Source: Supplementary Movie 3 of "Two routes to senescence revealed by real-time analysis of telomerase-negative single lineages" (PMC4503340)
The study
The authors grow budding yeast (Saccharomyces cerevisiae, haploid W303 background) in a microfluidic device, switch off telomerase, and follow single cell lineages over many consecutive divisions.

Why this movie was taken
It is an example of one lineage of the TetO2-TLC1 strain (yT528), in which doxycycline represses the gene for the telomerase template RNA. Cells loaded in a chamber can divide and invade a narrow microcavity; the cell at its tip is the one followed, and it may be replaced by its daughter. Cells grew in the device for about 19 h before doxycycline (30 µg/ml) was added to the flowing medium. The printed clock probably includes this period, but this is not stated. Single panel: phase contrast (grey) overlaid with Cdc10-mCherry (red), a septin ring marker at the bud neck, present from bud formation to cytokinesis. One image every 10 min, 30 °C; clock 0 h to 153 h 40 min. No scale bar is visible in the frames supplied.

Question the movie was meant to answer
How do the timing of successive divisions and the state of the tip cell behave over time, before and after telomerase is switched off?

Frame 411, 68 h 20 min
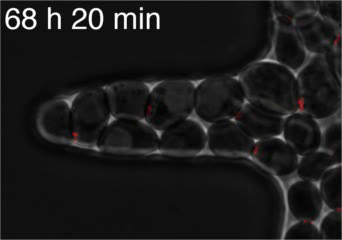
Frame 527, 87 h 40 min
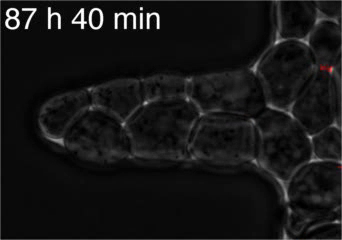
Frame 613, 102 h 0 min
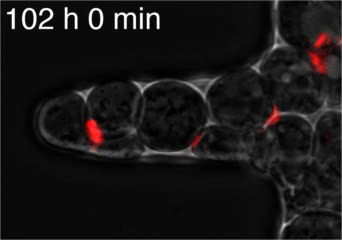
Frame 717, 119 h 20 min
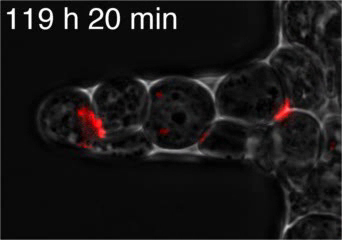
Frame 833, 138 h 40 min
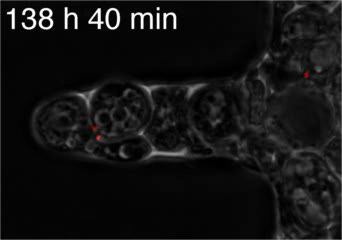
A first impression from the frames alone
A shared ringless pause ends in a near-synchronous restart, after which several cells enter long bright-necked holds. Seen: from 86 h 20 min to 92 h 40 min cavity cells show no ring or new bud and hardly move. Rings return at several necks from 93 h. At 96 h 40 min to 102 h the tip neck, another cavity neck and others near the mouth carry strong, long-lasting Cdc10, and the tip bud never separates. Known: telomere checkpoint arrest is typically budded, whereas nutrient limitation typically stops cells unbudded. Inference: two different arrests may follow one another. Cells might pause before Start because of a shared disturbance, then meet damage when they re-enter S phase. The pause may have helped precipitate the final arrest. The display changes at the start of the pause, so faint rings could be hidden.

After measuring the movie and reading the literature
Crowded yeast pause unbudded, then rebud almost together
In one pocket of late, telomerase-negative yeast, no division rings are seen for about six hours and no new buds for about four, then four sites gain rings within an hour; but the ringless spell begins exactly at a break in how the movie was recorded or displayed, and cells just outside keep showing rings.

The decisive tests (raw fluorescence, neighbouring cavities, acquisition and pump logs, calibrated pressure) cannot be run here, so the cause stays open. This is one event in one cavity of about seven cells.

After three and a half days these cells are large, packed and near the end of proliferation. The first reader saw a shared ringless pause, a near-synchronous restart and then long budded holds. Part survives.

No cavity ring is detectable in 20 of 20 kept frames from 86 h 20 to 92 h 40. But the stretch begins exactly where grey background steps from 17.1 to 11.2, and ring signal falls at all three such steps, near 43, 86 and 130 h. After the 43 h step rings vanish from the cavity for 160 min while cells keep growing and rearranging. The start of the pause is therefore poorly supported. Movie 2 has similar steps at almost the same intervals, suggesting blockwise recording or contrast setting. Image content also jumps at the 86 and 130 h steps, so unrecorded time is possible but not shown.

Display is probably not everything. Mouth rings keep ordinary size and brightness, though fewer are detected. Phase contrast shows no new cavity bud from about 88 h 40 to 92 h 40, with reduced frame-to-frame change. The two hours before that are not still: a bud that arose before the step takes over the tip. Between 93 h 0 and 94 h 0, four sites gain rings, three inside the cavity and one at its border.

The pause is not global: mouth rings appear in 18 of 20 frames, against a complete chip-wide stop. Inside, the cavity is widened by about 10-16 pixels and narrows at 94 h, when some cells round up. Confined growth is known to build pressure that slows yeast growth. I favour a local crowding delay at only 40%. Against it, three of four sites gain rings before the cavity narrows, widening began while rings were present, a dip in width at 533-537 brought no restart, and movie 2 bulges with rings present.

Whether the pause precipitated final arrest is untested. Two of three cavity sites enter long holds (tip to at least 130 h, another to about 101 h); the third is lysed by 95 h 20. A long-held ring existed before the pause. The paper already describes reversible delays, fewer than half of type B arrests in G2/M, and terminal arrest; it does not discuss neighbours, crowding or contrast steps in the parts read. No other movie repeats the pause (0 of 3). Interest is modest.

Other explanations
1. Display/recording artefact only (about 25%). For: onset exactly on a contrast step; after the 43 h step rings vanish while cells divide. Against: mouth rings keep normal brightness; new rings appear in the same display block at 93 h; no buds in phase at 533-557.
2. Shared disturbance at the break, such as stopped flow, a temperature or medium change, or unrecorded time (about 20%). For: registered change across the step is 0.616 (0.10-0.43 in the six steps before), 0.209 at 781/783 (about 0.03 before) and 0.523 in movie 2 at 519/520, where the tip cell is intact at 86 h 20 and lysed at 86 h 30. Against: mouth rings in 18 of 20 pause frames; Methods state constant flow of 28 ul/min; no gap is stated; other jumps >0.5 occur without a step.
3. Telomere-damage delays in related cells, coinciding by kinship (about 15%). For: late type B lineage; the paper says only 48% of type B arrests were in G2/M. Against: a telomere arrest is typically budded. Kinship was not traced.
4. The reader's version, in which the pause precipitated the final arrest: not testable, timing only, one event; only 2 of 3 followed cavity sites enter a hold. A long-held ring existed before the pause (one from about 84 h to the step).

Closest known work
Nearest for the arrests: PMC4503340 (source, opened): reversible long cycles then terminal arrest in single lineages; same movie, no neighbour synchrony or crowding. PMC8502270 (opened, passages): consecutive non-terminal arrests, adaptation or repair, and a distinct terminal regime; single-lineage statistics, no shared pause. Nearest for the cause: PMC11809470 (opened, passages): yeast filling a PDMS chamber build up growth-induced pressure that deforms the walls, and such pressure decreases growth; same readout in kind, but calibrated and not in telomerase-negative cells. Left as new: only one uncalibrated case in which a crowded cavity of late telomerase-negative cells shows an unbudded delay before budded arrest. PMC3561091 and PMC13168691 seen as abstracts only.

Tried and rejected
A threshold tied to background for cavity width was unreliable: it jumps with display steps and spikes, so only the gain-normalised width is used. A global halt: rejected, mouth rings in 18 of 20 pause frames. The same ringless run elsewhere: the 43 h run is display loss in dividing cells. A one-frame test across the main step was impossible because frame 518 was not kept; in movie 2 the 519/520 test is confounded by a scene change. Duplicate frames: none. Loss of focus: sharpness stays at 0.068-0.084 through the pause, so defocus is unlikely.

